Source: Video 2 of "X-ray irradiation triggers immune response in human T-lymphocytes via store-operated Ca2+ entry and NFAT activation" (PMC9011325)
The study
The authors expose human T cells (the leukemic Jurkat T cell line and blood mononuclear cells) to x-ray doses used in tumor therapy, and test by live imaging and immunostaining whether calcium signaling and steps linked to immune activation are affected.

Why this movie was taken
It follows NFAT, a calcium-dependent transcription factor, in a living Jurkat cell given 5 Gy x rays. The cell transiently expresses GFP-tagged NFATc2 (green); green shows where the tagged protein is. No separate marker for the nucleus or the cell membrane is shown. Single panel, confocal microscopy. The printed clock is in h:min and runs from 00:00 to 00:40 over 41 frames, so about 1 min per frame (the caption instead states one image per 5 s). Whether 00:00 is the moment of irradiation is not certain. A scale bar is drawn, but its length is not stated.

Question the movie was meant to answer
Where in the cell is NFAT-GFP after x-ray exposure, and does its distribution change over time, and if so when?

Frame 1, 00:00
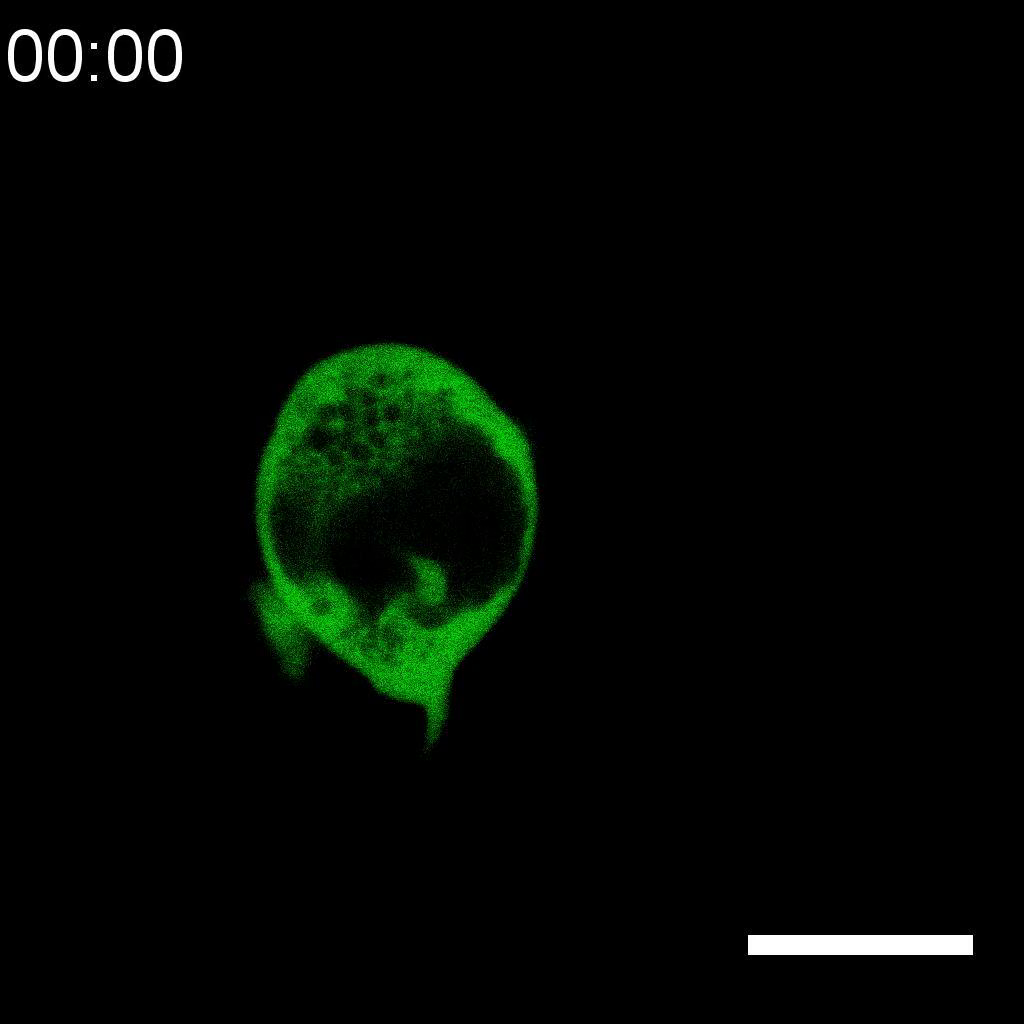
This Jurkat T cell is holding NFATc2 in the cytosol, the resting arrangement for this transcription factor. The NFAT-GFP fills a rim of cytoplasm and leaves a large compartment almost empty, which is most likely the nucleus, although no nuclear marker confirms it. The compartment is indented, with tongues of NFAT-rich cytoplasm pushing into it, fitting the lobed nuclei common in Jurkat cells. Small round gaps in the cytoplasm are probably organelles such as mitochondria or vesicles that exclude the protein. The cell also extends a narrow tail and a blunt side protrusion, so it is not simply a rounded, detached cell.

In T cells generally, heavy phosphorylation masks NFAT's nuclear import signal. When calcium stores empty, STIM proteins open Orai channels; sustained calcium entry activates calcineurin through calmodulin, calcineurin dephosphorylates NFAT, and importins carry it into the nucleus, where it helps drive cytokine genes such as IL-2. Kinases reverse this when calcium falls.

The experiment asks whether 5 Gy x rays can engage this pathway. NFAT location thus serves as a slow readout of calcium-calcineurin activity. At this moment any calcium signal has not produced visible nuclear accumulation; whether irradiation has just happened is uncertain.

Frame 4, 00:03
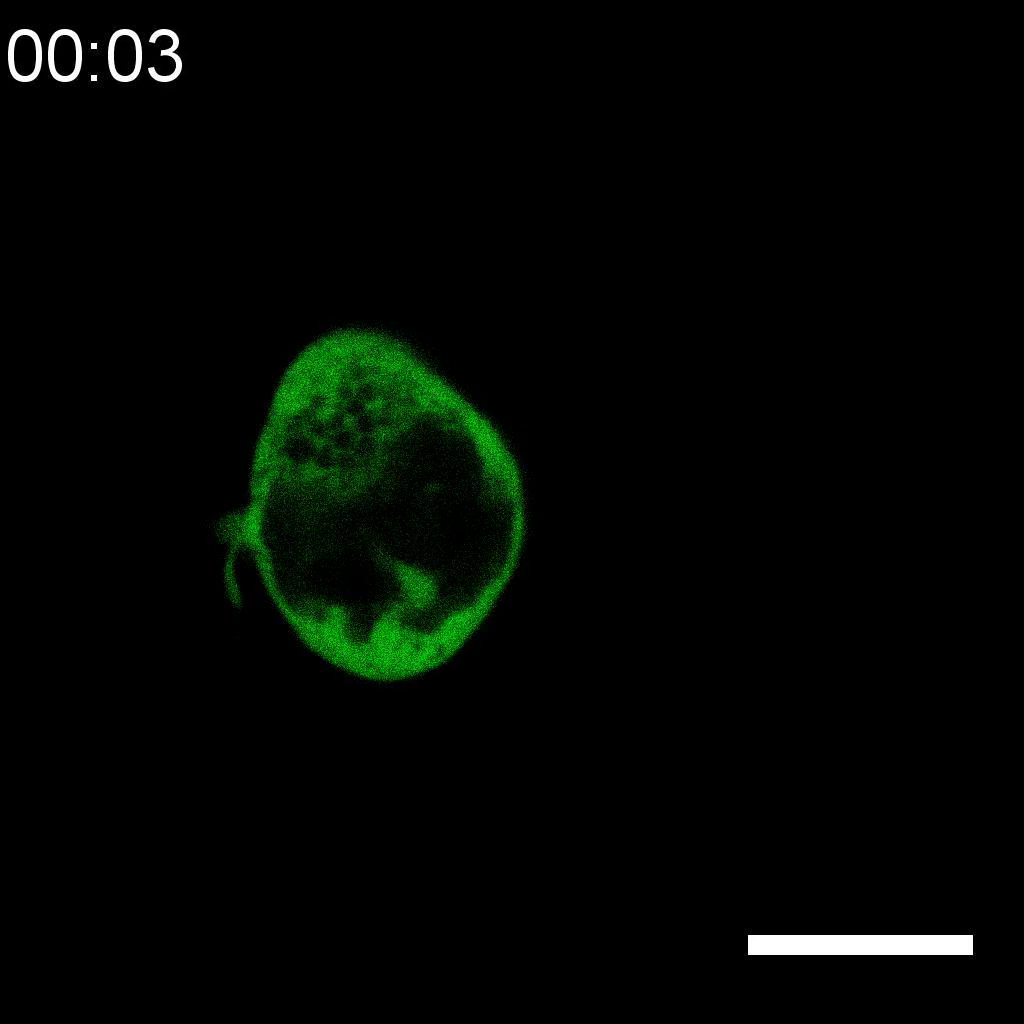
The cell is remodelling its surface within minutes while NFATc2 stays in the cytosol, so calcineurin has not yet driven visible import. The presumed nucleus remains nearly empty of NFAT-GFP, and the NFAT-rich tongue keeps its place and sharp edge, as expected for cytoplasm filling a nuclear fold rather than protein leaking inward.

The cell withdraws its tail within the first minute and rounds that end by the second. The side protrusion thins and is lost from this optical section, then a new one with a thin, curved thread appears farther up the same flank. Actin assembly and actomyosin contraction probably power this turnover, though a thin protrusion can also swing out of focus. Such motility is common in Jurkat cells and is not by itself evidence of a radiation response.

The cytoplasmic gaps remain clustered and round, with a larger one briefly in focus, which favours vesicles or droplets over elongated mitochondria. A brief calcium rise could still have gone unseen, since NFAT import lags calcium by minutes.

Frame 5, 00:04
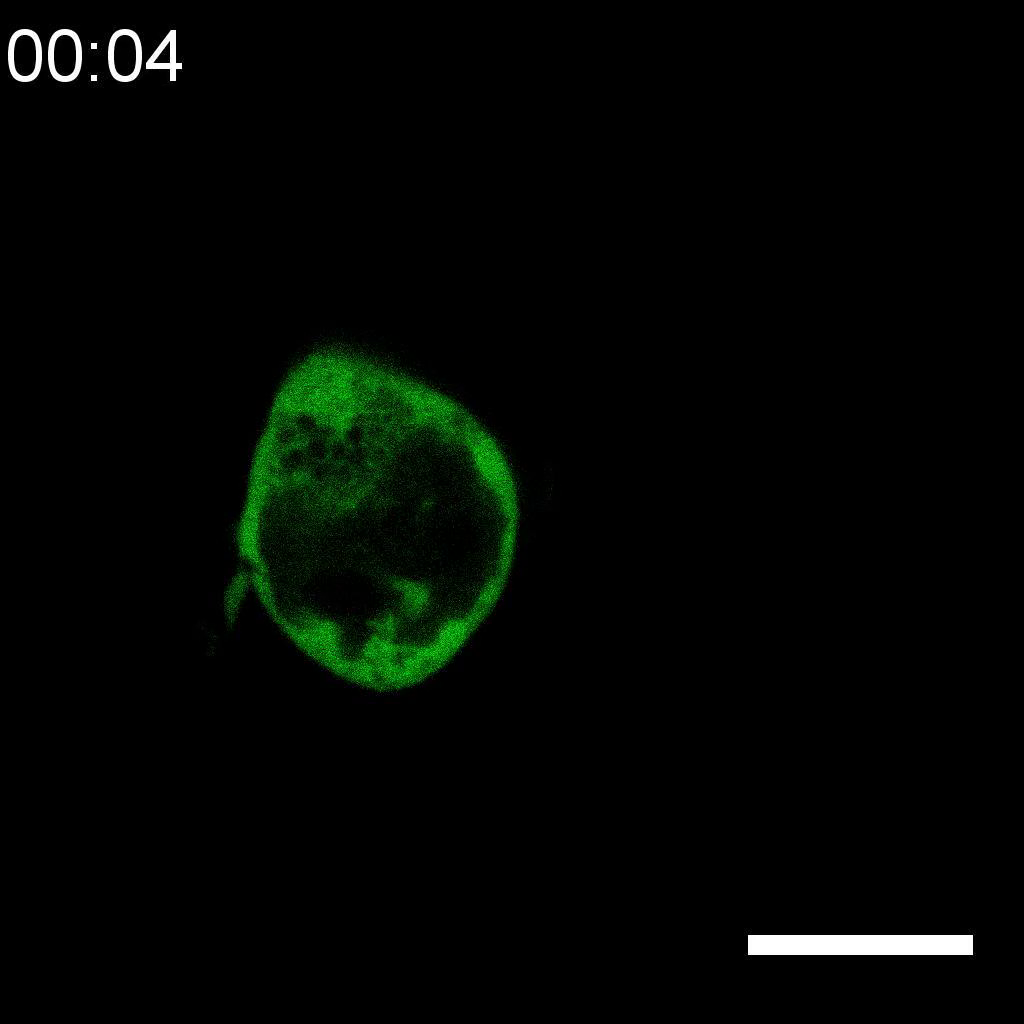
NFATc2 is still held in the cytosol; at most a trace has reached the presumed nucleus, which stays at roughly a tenth of the rim's brightness. A faint haze below the vesicle cluster fades into the nuclear area and was already there a minute ago. That part is probably cytoplasm overlapping a sloping nuclear surface. A fainter, more even signal across the rest of the compartment, slightly stronger than a minute ago, could be the first imported NFAT, but one minute is too short to tell it from a shift of the optical section.

The cell continues to reshape itself. The blunt base of its side protrusion has flattened into the flank, leaving a short process that trails along the surface, joined by only a thin neck in this section. The opposite shoulder flattens, and the vesicle-like gaps now sit closer to the protruding flank, beneath a cap of gap-free cytoplasm. Cortical actomyosin could drive this, carrying organelles with the flowing cytoplasm. The NFAT-rich tongue is smaller and now looks separated from the rim, which fits a nuclear fold tilting through the focal plane.

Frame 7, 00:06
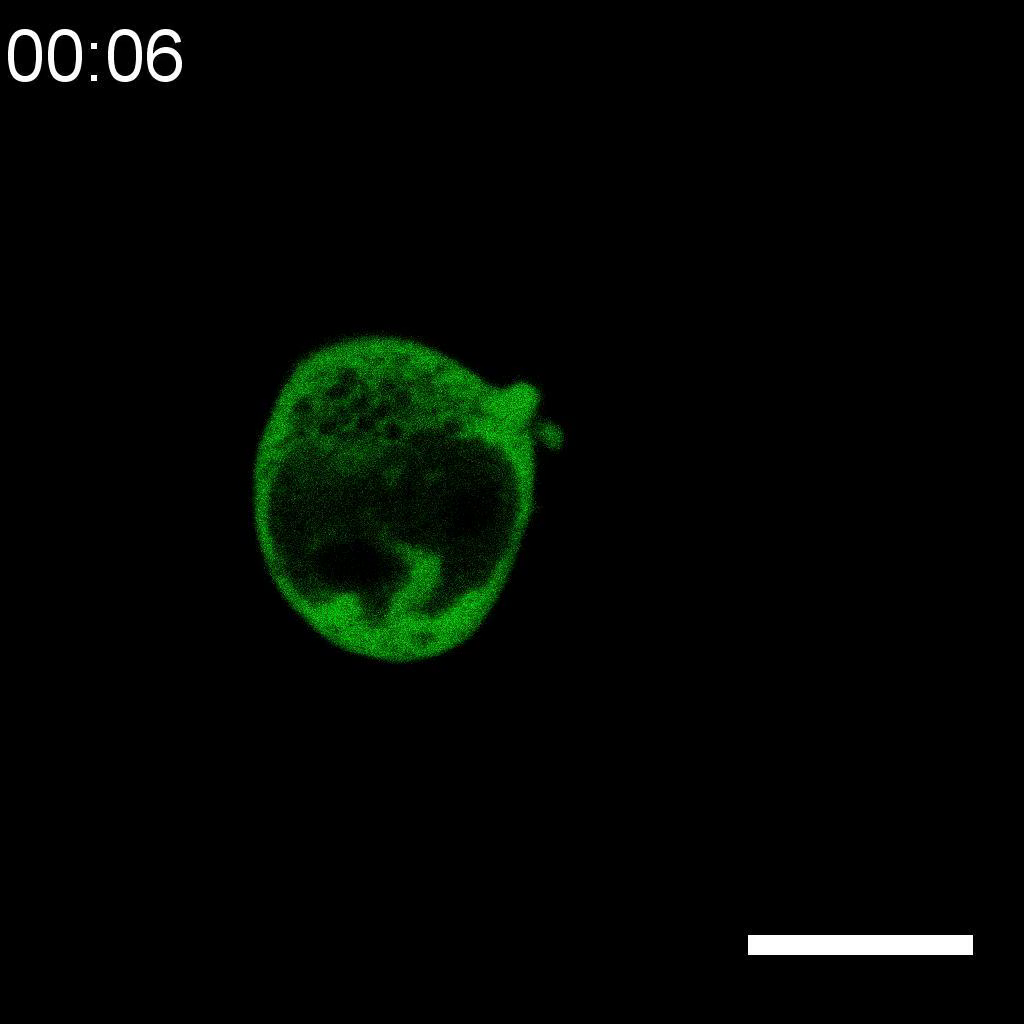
The cell switches the side on which it protrudes, while NFATc2 remains mostly cytosolic but begins to show in the presumed nucleus. The process on one flank is gone within a minute, and a thin, looped ruffle appears on the opposite shoulder. By 00:06 a blunt knob full of NFAT-GFP stands there, with a small piece beside it that may be joined out of plane. Probably actin first pushes out a thin sheet, then cytoplasm flows in or the sheet folds back. The vesicle-like gaps spread through a broader cytoplasmic region, replacing much of the gap-free cap.

The tongue reconnects to the rim as a continuous, sharp-edged strip, which strengthens the case for cytoplasm in a nuclear fold. The presumed nucleus now holds a faint signal, with two darker patches that are probably nucleoli excluding the protein, which supports its identity. This signal grows by about half over the two minutes, to nearly a fifth of the rim, while the larger nucleolus stays almost black. Out-of-focus cytoplasm would veil the nucleolus as well, so a little NFAT is probably entering the nucleoplasm, the earliest sign that calcineurin may be freeing part of the pool.

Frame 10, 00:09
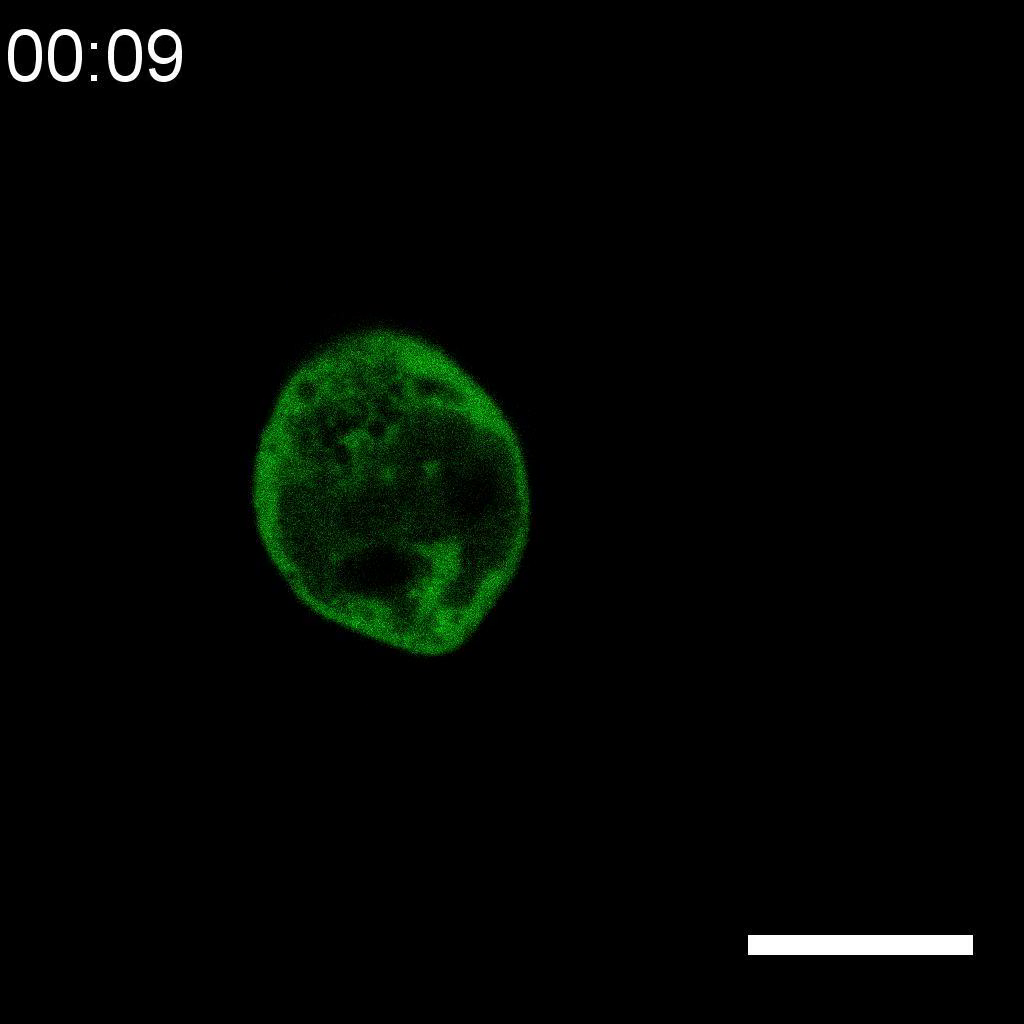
NFATc2 remains mainly cytosolic, but it is slowly entering the presumed nucleus. The nucleoplasmic signal rises steadily from 00:06 to 00:09, by about 40%, to around a quarter of the rim's brightness, while the rim and fold become somewhat dimmer. Bleaching could dim the rim but cannot brighten the nucleus. The two presumed nucleoli stay in place and still exclude the protein, so the added signal is probably in the nucleoplasm rather than veiling it from above or below. A gradual shift like this is expected if calcineurin is dephosphorylating a small part of the pool, although calcium and calcineurin are not shown and a change of section could contribute.

The cell meanwhile retracts its shoulder knob, which shrinks to a small tip at 00:07 and is gone by 00:08, leaving a smooth flank. The opposite pole then narrows into a blunt corner with a flattened side, probably through cortical contraction. The NFAT-rich fold keeps its bent shape, and small bright spots persist within the nuclear area, either cytoplasm in narrow nuclear invaginations or small local gatherings of NFAT in the nucleus.

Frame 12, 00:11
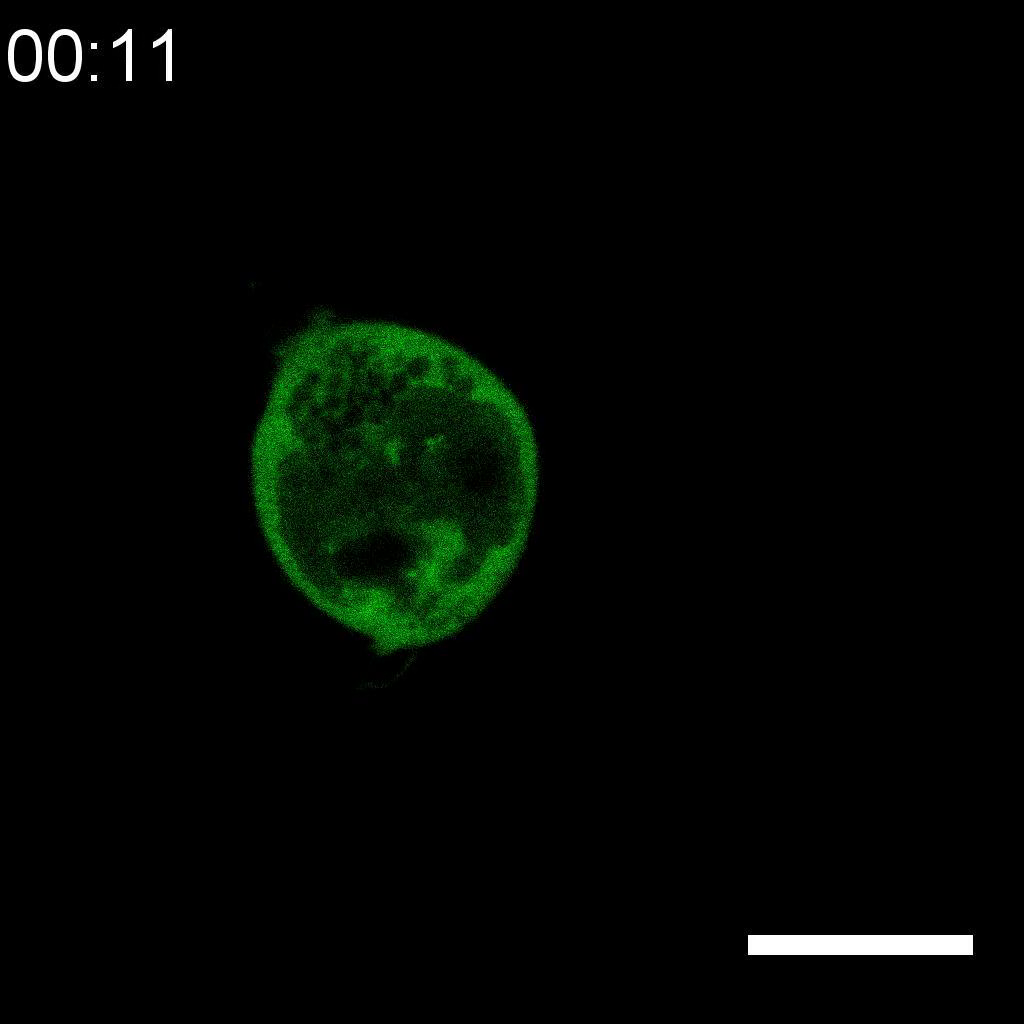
NFATc2 remains mainly cytosolic, yet import probably continues. The presumed nucleus brightens by roughly another third between 00:09 and 00:11, to about a third of the rim's brightness, and the two presumably nucleolar patches stand out more sharply inside it. The rim does not dim over the same two minutes, so the softening contrast comes from NFAT gained by the nucleus and not from fading of the cytosol. The cytosolic pool is large, so the small amount that has left it need not show.

The cell loses its blunt corner and rounds up, probably as local cortical tension relaxes, then resumes protruding at two sites. A faint, curved thread stands off the vesicle-rich shoulder at 00:10, and by 00:11 small, ragged projections occupy that shoulder. A knob with another fine thread appears at the opposite pole. The threads are probably edges of thin, actin-driven ruffles whose bases lie out of plane. The vesicle-like gaps also shift and regroup, while the NFAT-rich nuclear fold persists.

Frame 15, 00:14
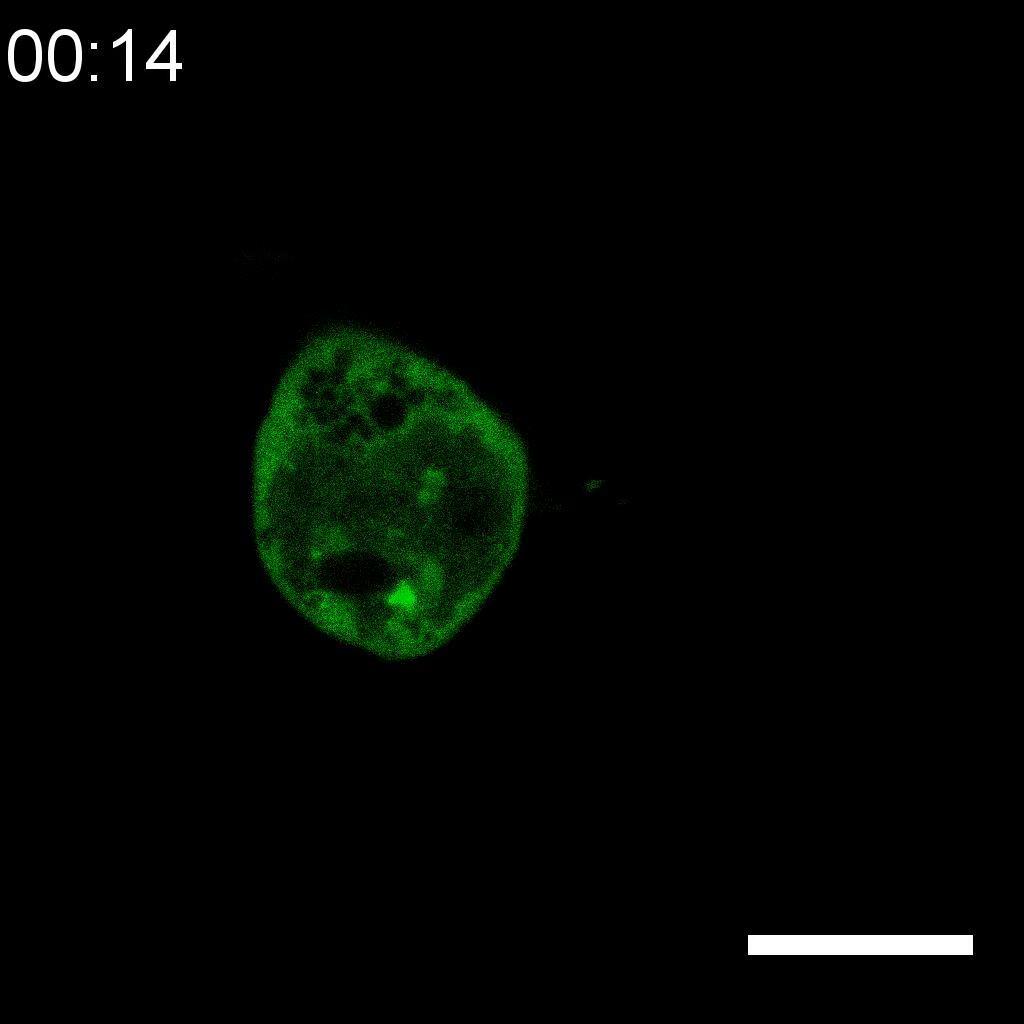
NFATc2 continues to shift from cytosol to nucleus. Between 00:12 and 00:14 the cytoplasmic rim dims and thins while the nucleoplasm gains further, reaching nearly half the rim's brightness, as expected if calcineurin is freeing NFAT for import. The largest presumed nucleolus stays almost black, so this is more than a veil of cytoplasm, though a tilted cell could add to the thinner rim.

The protein also concentrates locally: specks at the fold's base at 00:12 become a compact focus by 00:13 and the brightest point in the cell at 00:14. Because it outshines ordinary cytoplasm, a simple fold cannot easily explain it; clustered NFAT-GFP or GFP held in an organelle is possible, and its compartment is unresolved. Meanwhile the tongue fades, and the spots within the nuclear area merge or give way to a larger double-lobed one, as either moving folds or growing NFAT clusters would do.

The cell resorbs its polar knob, flattens one flank, and by 00:14 shows a large, round, vacuole-like gap among the vesicles.

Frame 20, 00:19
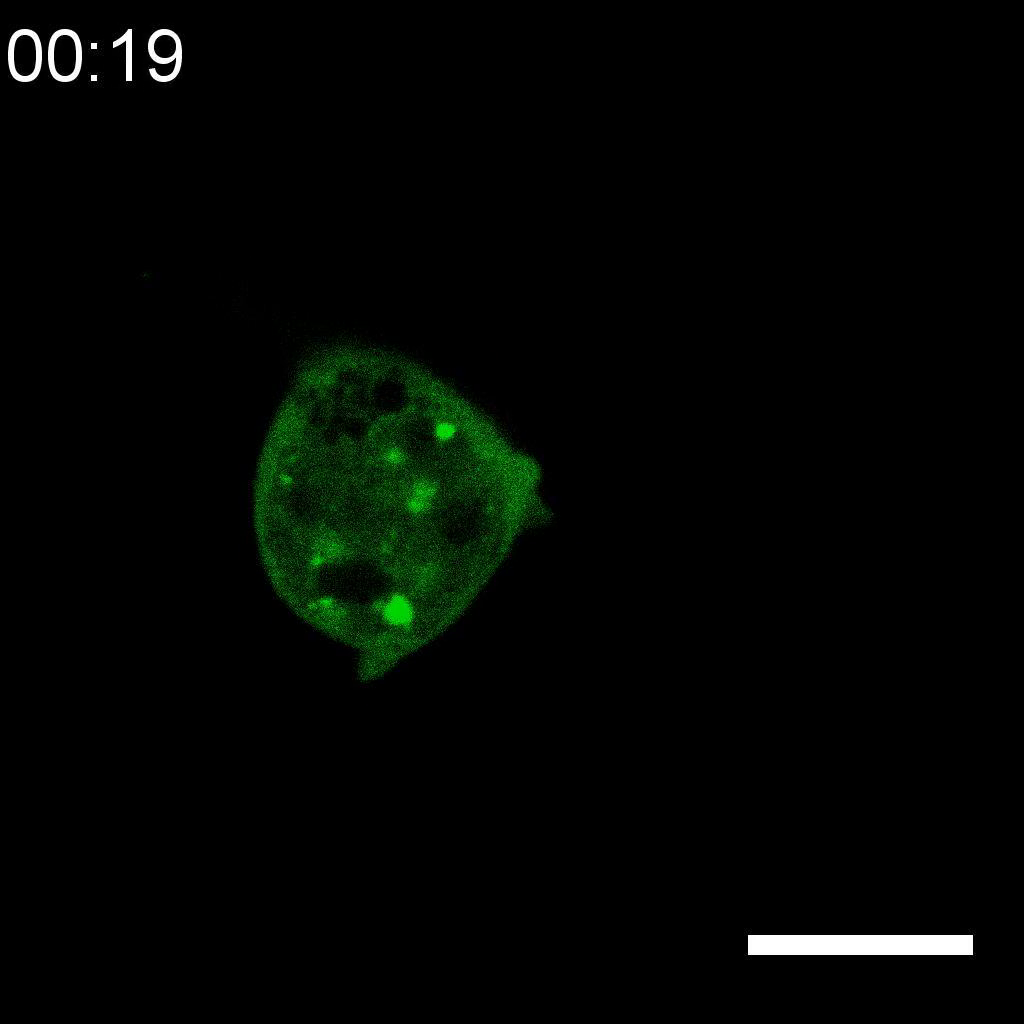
NFATc2 keeps building up in the nucleus, mainly as the cytosol empties. From 00:14 to 00:19 the nucleoplasm gains about a fifth, while the cytoplasm between the vesicles loses nearly a quarter, so the nucleoplasm reaches roughly two thirds of the rim's brightness. The haze surrounds dark patches, now including one near the left flank, that are probably nucleoli. Such evening-out fits calcineurin having dephosphorylated part of the pool during sustained calcium entry; a tilting nucleus could contribute.

NFAT-GFP also gathers into more foci. The basal one persists and rounds up, a second appears by 00:15 near the upper nuclear edge and stays, and a smaller one joins by 00:17. A cluster beside the lower dark patch peaks at 00:18, then fades. Several outshine the rim, so they are not simply cytoplasm in folds: some may be NFAT assemblies in the nucleus, though aggregates or organelles remain possible.

Meanwhile, detached-looking flank pieces prove to be a forked protrusion, joined by 00:17, which shortens into a blunt cap as a spike grows at the lower pole.

